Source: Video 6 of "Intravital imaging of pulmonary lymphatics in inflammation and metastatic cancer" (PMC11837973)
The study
The authors hold a segment of lung still under a small suction window in anaesthetised, ventilated mice, and film the collecting lymphatics and surrounding spaces beside pulmonary veins, to study lymph flow and leukocyte traffic in inflammation and cancer.

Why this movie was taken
It is part of the tests of treatments that might alter leukocyte traffic in lymphatics. Pertussis toxin inhibits signalling through Gαi proteins, which act downstream of chemokine receptors such as Ccr7. Rosa26 mTmG mice received LPS into the airways to inflame the lungs, plus pertussis toxin (1 µg i.v.; given before LPS per the figure legend, immediately after per the methods) or vehicle. Red marks all cell membranes. The movie opens with a clip labelled vehicle control + LPS and ends with one labelled pertussis toxin + LPS; magnification may differ. Images are single-plane 2D scans. Scale bars 50 µm. The printed clock reads 0:00:10 at the start and 0:01:33 at the end, and may restart between clips.

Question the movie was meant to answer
Does pertussis toxin affect leukocyte flow within pulmonary lymphatics after LPS, and if so how?

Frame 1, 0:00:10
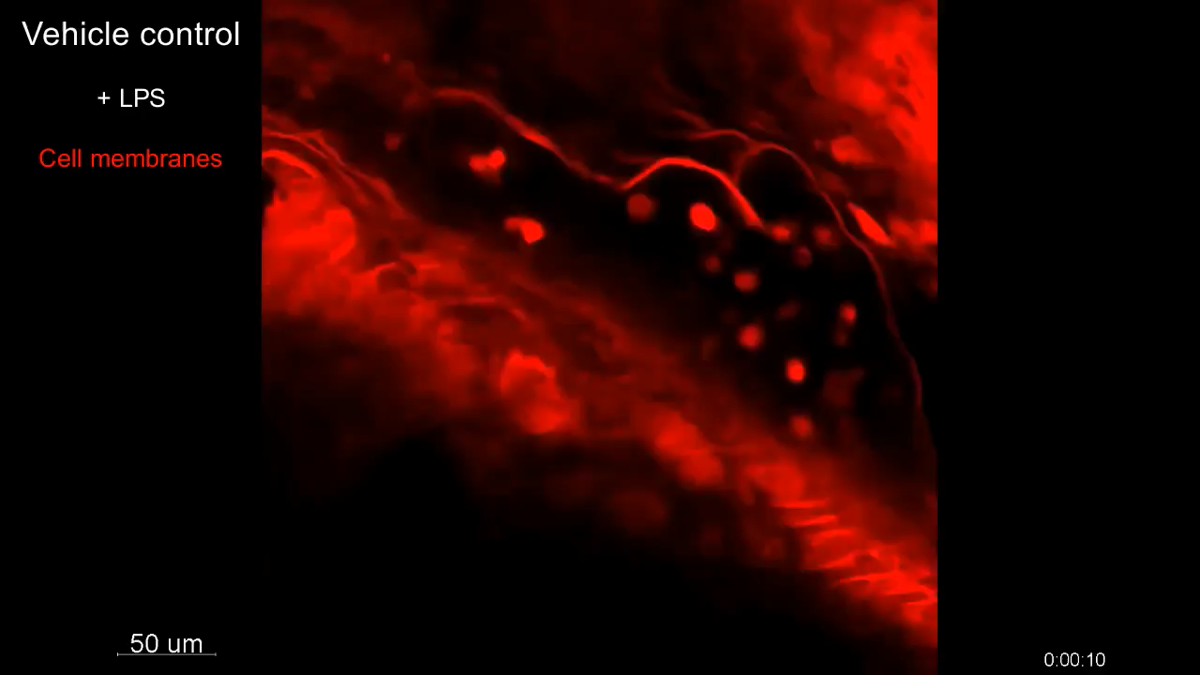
A collecting lymphatic drains this inflamed lung, carrying fluid and leukocytes from the tissue toward the draining lymph nodes. Its endothelium forms the thin, scalloped membrane line around a dark, unlabelled lymph space; an inward-curving fold where two wall lines meet is probably a valve leaflet, which would limit backflow. The thicker tissue along the opposite side is probably the pulmonary vein wall, and its regular cross-bands fit the muscle that sheathes this vein in mice. Pulmonary collecting lymphatics are known to have little or no smooth muscle, so breathing movements are thought to help drive lymph.

In other tissues, Ccl21 from lymphatic endothelium guides Ccr7-bearing dendritic cells and T cells into lymphatics through Gαi. Pertussis toxin disables Gαi, so it should test whether cells need this signalling to enter; once inside, they could still be carried passively by lymph.

In this vehicle-treated, LPS-exposed mouse, leukocytes already occupy the lumen: roughly fifteen rounded bodies, many about 10 µm across, lie mostly separate and away from the wall, densest beyond the probable valve. Their shape suggests suspension rather than crawling, but the membrane label cannot identify cell types, and one frame shows neither speed nor direction.

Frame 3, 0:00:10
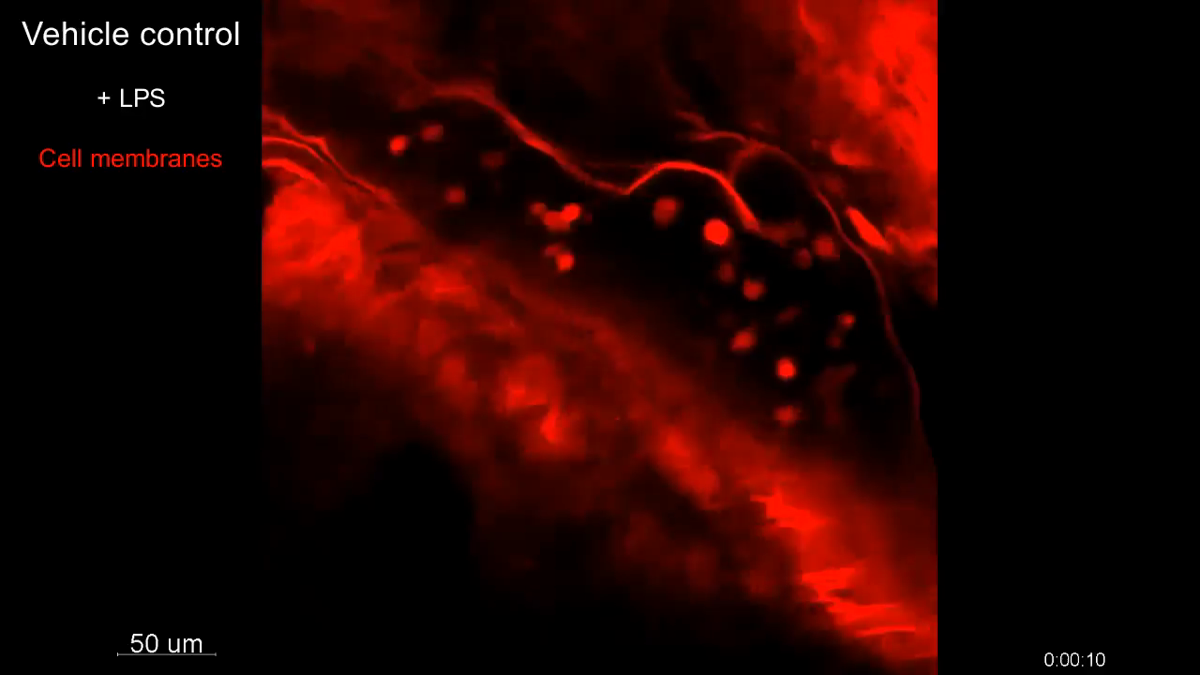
Lymph is now pushing leukocytes along the vessel toward the dense group beyond the probable valve. Several cells have entered the upstream stretch. A pair already there has advanced roughly 40 µm and its neighbour about 20 µm, while the nearby lymphatic wall has barely shifted. The printed clock does not advance, but about eight images fill each clock second, so this step took roughly 0.13 s. That makes the fastest cells travel near 300 µm/s, far beyond any crawling leukocyte; they are being carried passively.

The flow is uneven. Cells beside the fold advance only about 10 µm, and those beyond it move just a few micrometres, some on the vein side slightly backward. Lymph probably slows and gently recirculates where the lumen widens behind the leaflet, although a brief pause in flow or cells shifting across the single plane could look similar. The vein wall's cross-bands shift and distort, so ventilation or heartbeat probably moves that side and may help push lymph. One step this short shows fast lymph motion in this control, but not yet how much of it is lasting progress.

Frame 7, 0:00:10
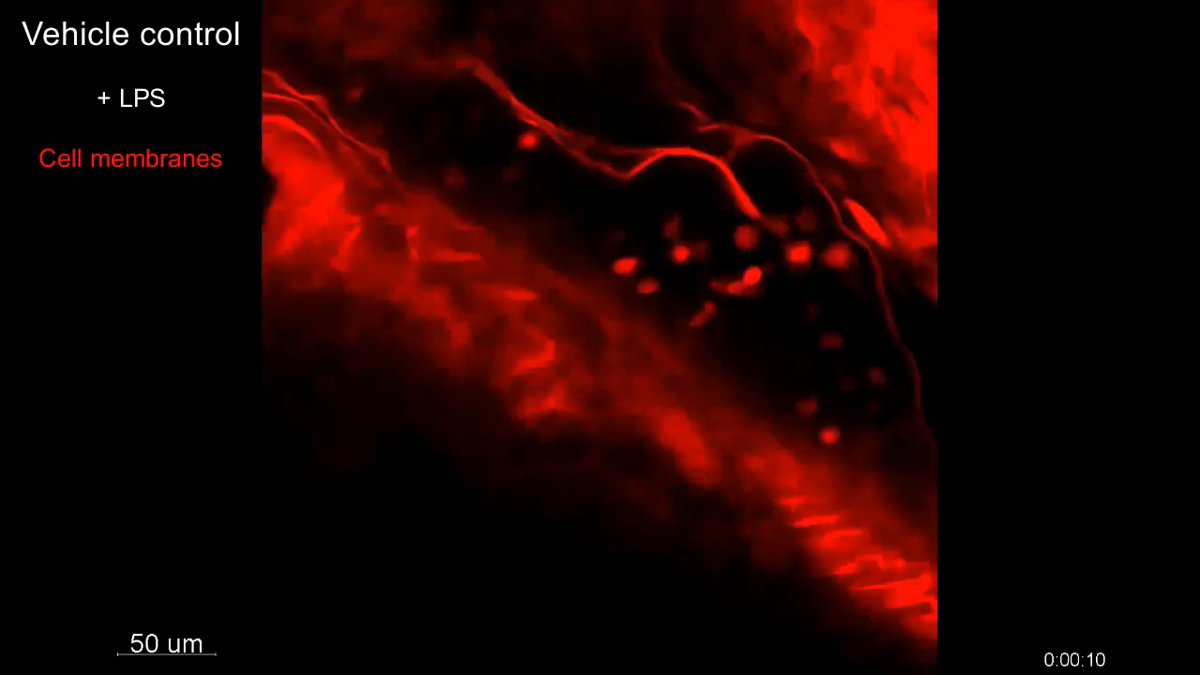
Lymph carries another group of leukocytes past the probable valve, and flow now reaches the wider space beyond it. If neighbours have kept their order, the two bright cells beside the fold have each moved about 40 µm downstream, and cells near the vein side about as far. The upstream stretch, which held a small crowd, now has only a few cells in plane. Such similar steps in separate, mostly rounded cells fit bulk flow, although identities are uncertain across so large a jump. This weakens my earlier suggestion of recirculation behind the leaflet; a brief lull in pulsatile flow now seems likelier.

The fold hardly moves, so the valve seems to stay open. Upstream, the lymphatic wall and adjoining vein tissue shift together by about 15 µm, and the vein's bands change shape. Breathing or heartbeat probably moves this tissue and may help drive the pulse, but cells leaving the plane could contribute to the apparent emptying.

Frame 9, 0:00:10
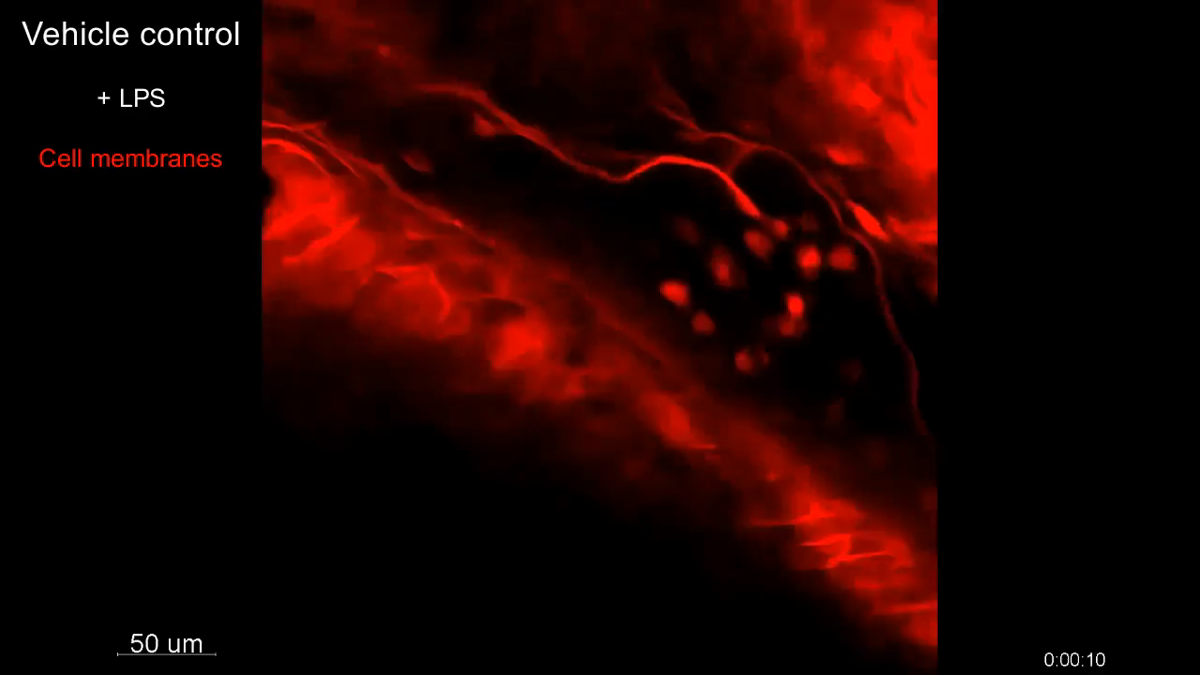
Lymph carries the leukocyte group a little further downstream, but the push is fading first beside the valve. Assuming neighbours keep their order, cells in mid-lumen and toward the vein advance about 20–35 µm, while the three or four lying just beyond the leaflet tip move only about 1–6 µm. Two of these slow cells are probably the bright pair that was swept roughly 40 µm into place in the previous step, so they have stopped abruptly and were not resting there all along.

All lie in the same stretch, so a lull in the whole flow cannot explain the difference. Lymph in the valve sinus may be slow, as expected where a leaflet shelters the wall side, or it may reach its turning point there sooner than in mid-lumen. No cell clearly moves backward to decide between these.

The leaflet tip holds its place, so lymph probably still passes an open valve. Upstream, both lymphatic walls shift toward the vein by roughly 15–20 µm with no obvious narrowing, which fits ventilation or heartbeat displacing tissue better than the lymphatic squeezing itself, as expected for lung lymphatics, which lack a smooth muscle coat (PMC10043242). Only a couple of cells remain in plane there, though out-of-plane motion may hide some.

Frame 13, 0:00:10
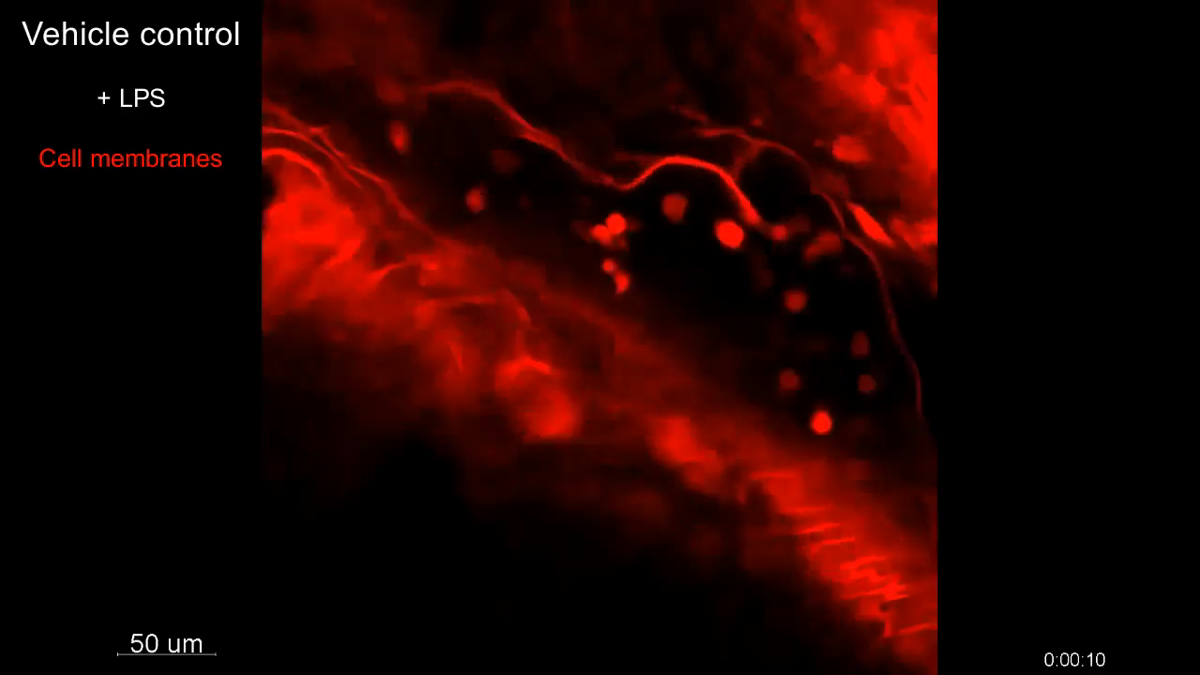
Lymph has now swung backward and returned the same leukocytes to the upstream side of the valve. The bright cell and its dimmer neighbour that had been carried beyond the leaflet tip are back beside the fold, a reversal of roughly 40 µm in about 0.13 s. Upstream of them a distinctive group of four or five touching bodies has re-formed, and a bright cell has reappeared near the vein side. The arrangement closely resembles the one seen just before the forward push, about 0.4 s earlier, so these are returning cells and not a new batch.

Leukocytes therefore ride a to-and-fro motion of the lymph. The touching group now sits some 25 µm ahead of where it stood after the first step, but the cycle may not be at exactly the same point, so this is only a hint of net transport.

The cells cross the level of the leaflet tip in both directions, so this probable valve does not stop the brief backflow in this plane; its partner leaflet may lie out of view. A small body at the tip barely moves through all of this. The leaflet nearly holds its position while vein-side tissue shifts and changes shape, again fitting ventilation or heartbeat as the drive.

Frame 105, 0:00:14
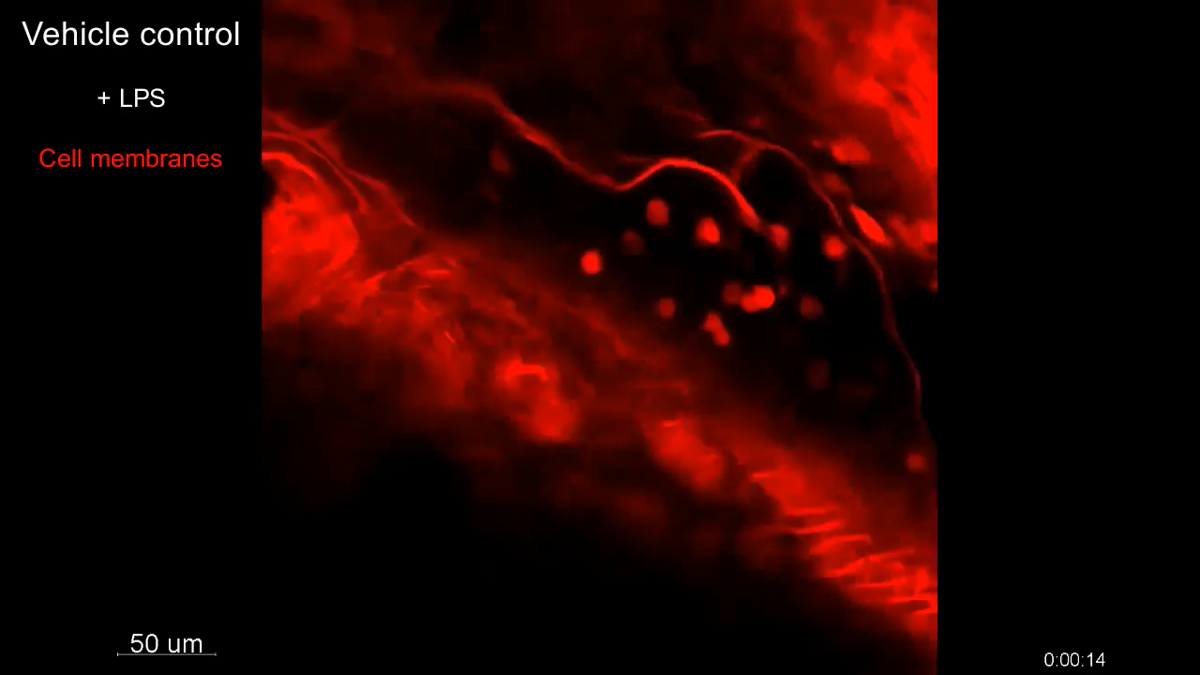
Lymph in this control is oscillating while also carrying leukocytes steadily forward. Each swing repeats about every 0.57 s, close to 106 per minute, a rate that fits the ventilator. Within one cycle, a recognisable cluster of about ten cells swings downstream and returns to nearly its starting arrangement, with a net advance of only about 5–10 µm in several mid-lumen and vein-side cells. Individual swings reach roughly 50 µm while the leaflet moves far less, so tissue displacement alone is an unlikely cause.

These small gains add up. The group of touching cells that stood upstream of the fold four seconds ago now lies beyond the leaflet tip, toward the vein side, about 110 µm further on when compared at similar points of the cycle. That is roughly 30 µm/s of net transport. Ventilation probably squeezes and releases the lymph, and a slower forward flow rides on the pulse.

A bright doublet returns from beyond the leaflet tip to level with it, so the probable valve does not visibly block this brief reversal; its other leaflet may lie out of plane. Cells tucked beside the leaflet progress much less than those in mid-lumen. The lumen still holds over a dozen cells. The small body at the tip remains in place, probably attached or part of the leaflet.

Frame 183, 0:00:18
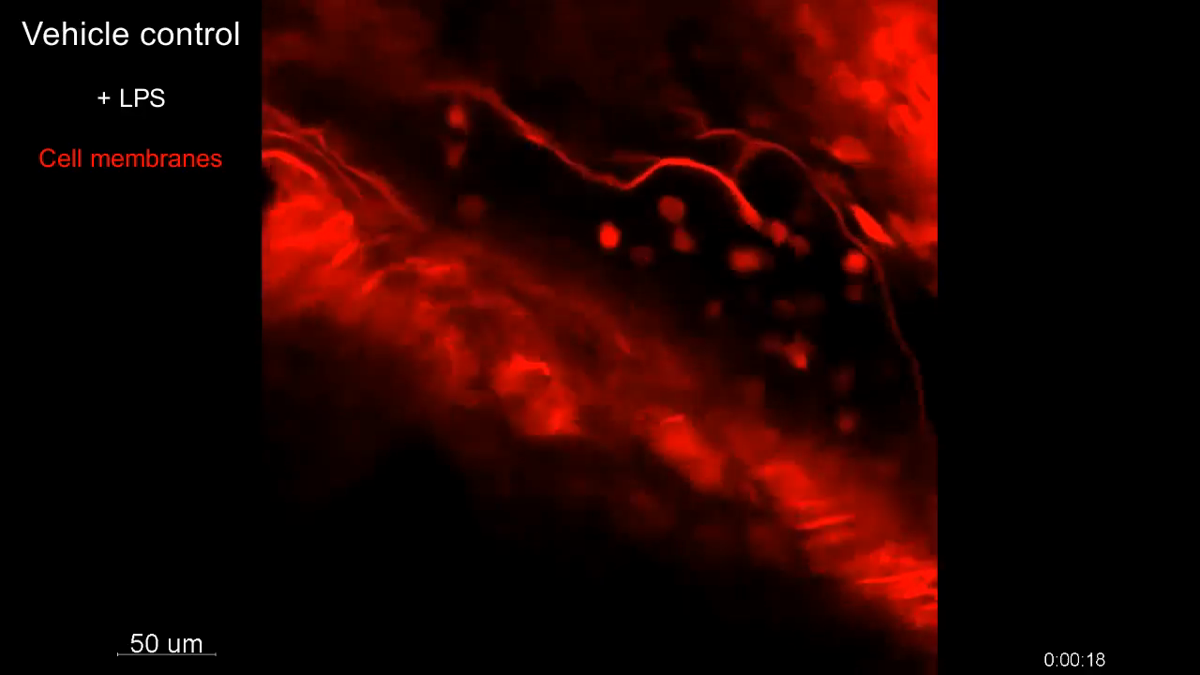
Lymph in this vehicle control is still pulsing back and forth, and fresh leukocytes have come down from upstream. The brightest cell just upstream of the leaflet was first recognisable high in the upstream stretch about 1.7 s earlier. Compared at the same point of the cycle it has since moved roughly 90 µm, near 50 µm/s, with other cells following behind it. It gains about another 20 µm over the present cycle.

Net transport is uneven across the vessel. Cells beside the leaflet swing away and then re-form much the same pattern, most within about 5 µm of their starting places, and a dim cell sheltered under the fold has been found there at every matched point for several seconds. Mid-lumen cells arriving from upstream progress fastest. Slower flow near the wall and leaflet than in mid-lumen would produce this pattern, although look-alike cells could replace one another.

The lumen still holds well over a dozen leukocytes, with two or three in the upstream stretch, so supply keeps pace with what is carried on. Most bodies stay rounded and free of the wall, supporting suspension over crawling. The leaflet and the small body at its tip hold nearly still through the swing, strengthening the view that this body is attached.

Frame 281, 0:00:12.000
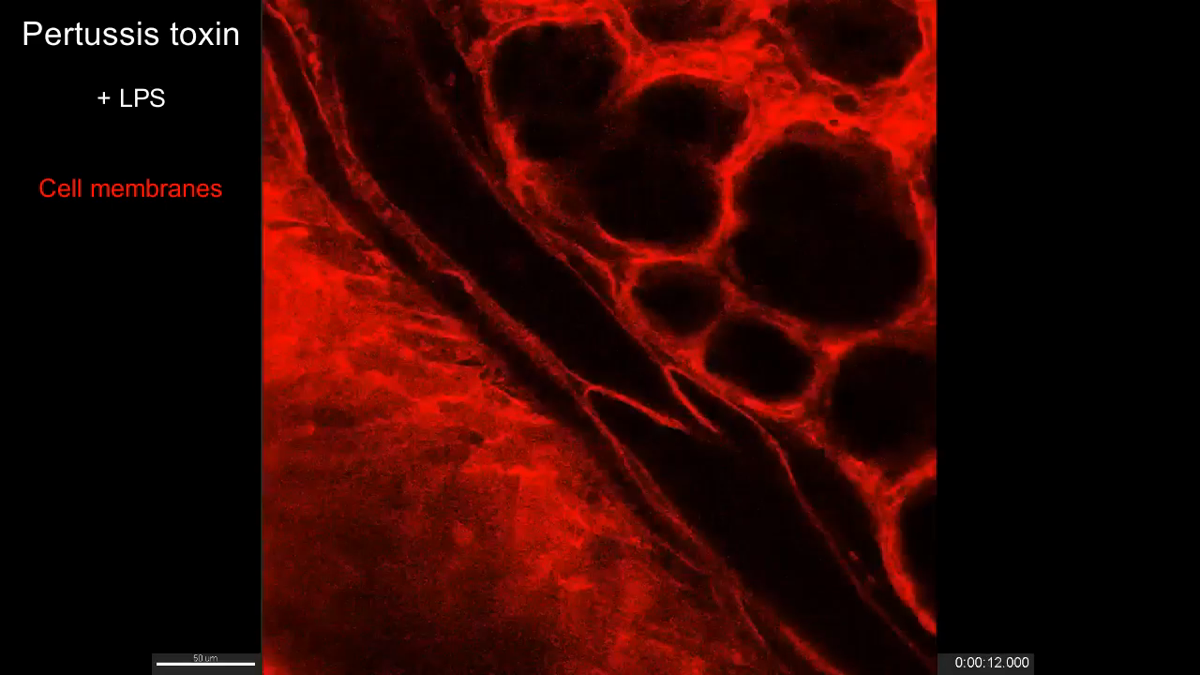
Under pertussis toxin, this lung's collecting lymphatic carries almost no visible leukocytes, even though LPS was also given. This is a different mouse, on its own clock. In successive images its lumen shows at most one faint, out-of-focus shadow, whereas the control held over a dozen bodies in each cycle. Loss of Gαi signalling probably kept cells from following chemokines into lymphatics, for example through Ccr7; in infected mouse lungs, pertussis toxin reduces dendritic-cell delivery to the draining nodes (PMC9216613). Fewer cells reaching the tissue could look the same, and one vessel in one plane cannot exclude local differences.

The vessel itself looks intact. Two valve leaflets form a V pointing downstream, their tips roughly 10–20 µm apart and never seen to meet here. The lumen widens from about 33 to 42 µm between images, and the alveoli beside it shift and change outline, so ventilation probably still moves this vessel. The clock advances a full second per image, longer than one control tissue cycle, so if it is right these images do not follow a single breath in order. Blocked movement seems a less likely cause of the empty lumen than failed entry, but with no cells to trace, lymph flow cannot be measured.

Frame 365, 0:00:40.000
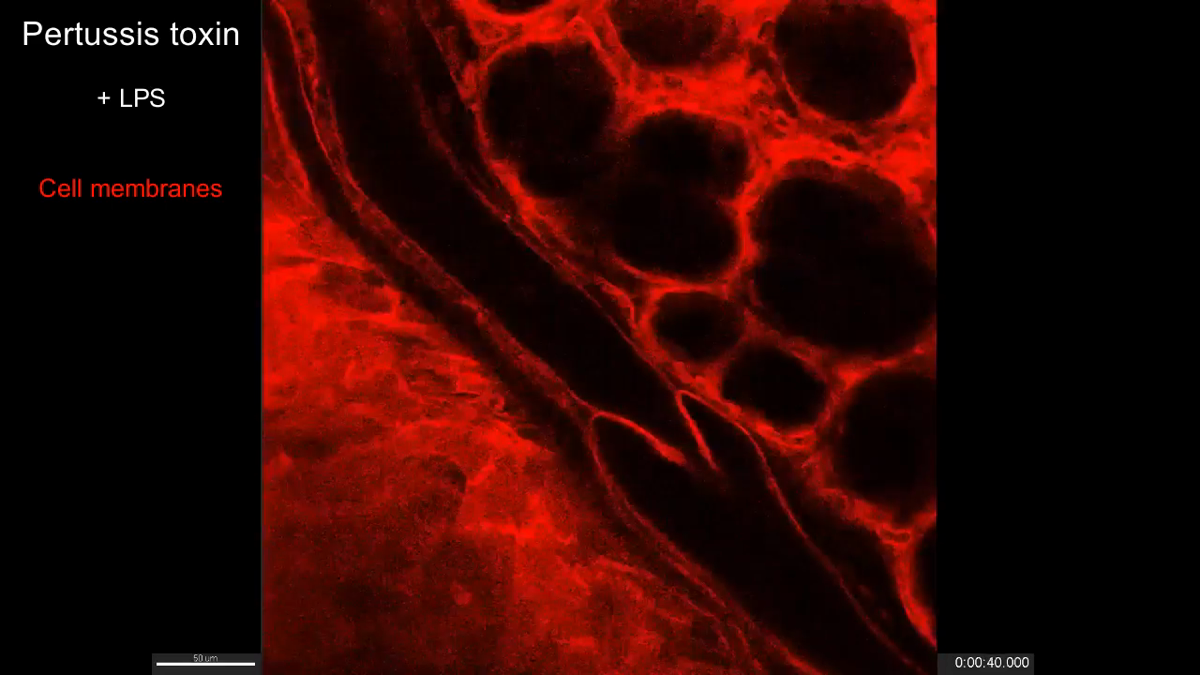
Pertussis toxin leaves this LPS-exposed vessel essentially without visible leukocytes 28 seconds later by its clock, so the empty lumen is not just a momentary gap. Over several successive images I see at most a faint, out-of-focus shadow upstream of the valve. In the control, cells swung back and forth at each breath-like cycle while more arrived from upstream, so some would have been expected in view at almost any moment. The result still fits reduced entry when Gαi signalling is blocked, but it cannot show whether cells are held in the tissue or never reached it.

The lymphatic wall and both leaflets remain intact. The leaflet tips stand roughly 10–20 µm apart, so the valve is probably not sealed shut, although a plane shift could widen the gap. The lumen again varies between about 34 and 43 µm while the alveoli change outline, but the two do not vary in a consistent partnership, and tissue moving during the scan can distort shapes. Ventilation evidently moves the tissue; whether it pumps the lymphatic cannot be read here.

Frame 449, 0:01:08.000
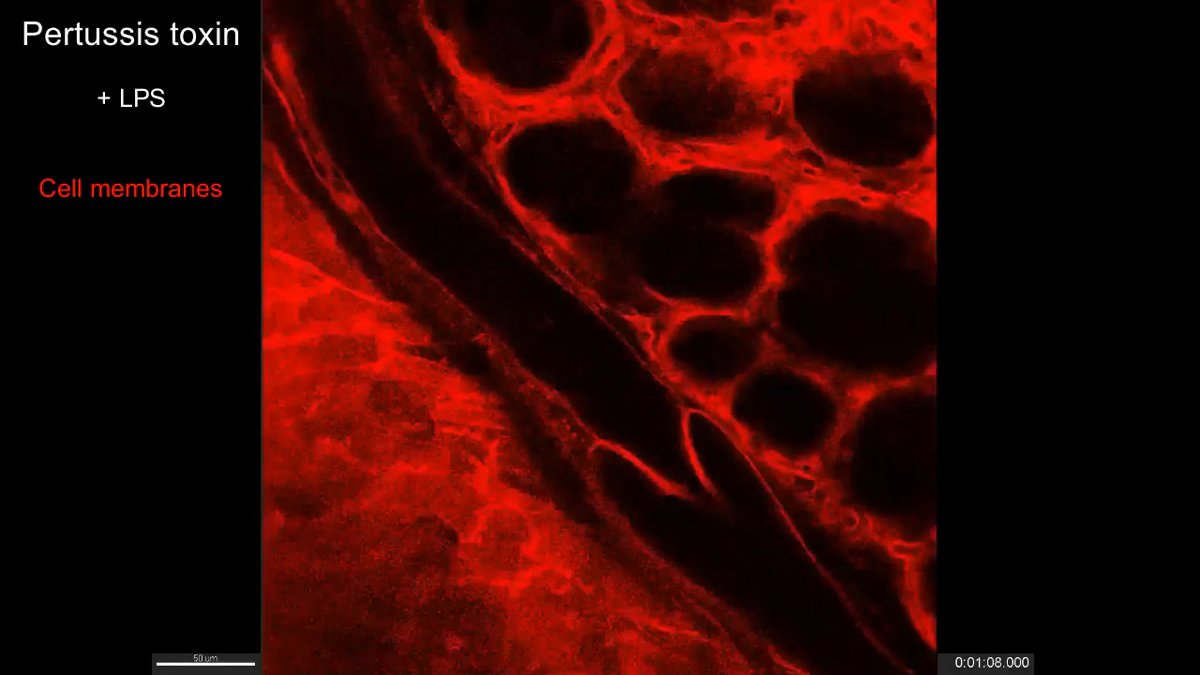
Pertussis toxin still leaves this LPS-inflamed lymphatic essentially empty of leukocytes after nearly a minute of observation by its clock. In successive images the lumen shows only a faint shadow upstream of the valve, while the control held over a dozen rounded bodies in each cycle sampled. This persistence supports a sustained lack of cells rather than a momentary gap. Gαi blockade probably acts before cells join the lymph, since cells already inside would not need chemokine signalling to be carried along. No obvious crowd of rounded cells waits outside the lymphatic wall, so if cells are held back, they are probably dispersed or out of plane; reduced recruitment to the lung also remains possible.

The wall and valve are preserved. The leaflet tips stay roughly 10–15 µm apart, much as before, so the valve shows neither a lasting opening nor a seal. Alveoli stretch in different directions as tissue moves during the scan, so this clip cannot establish true valve movement or pumping.

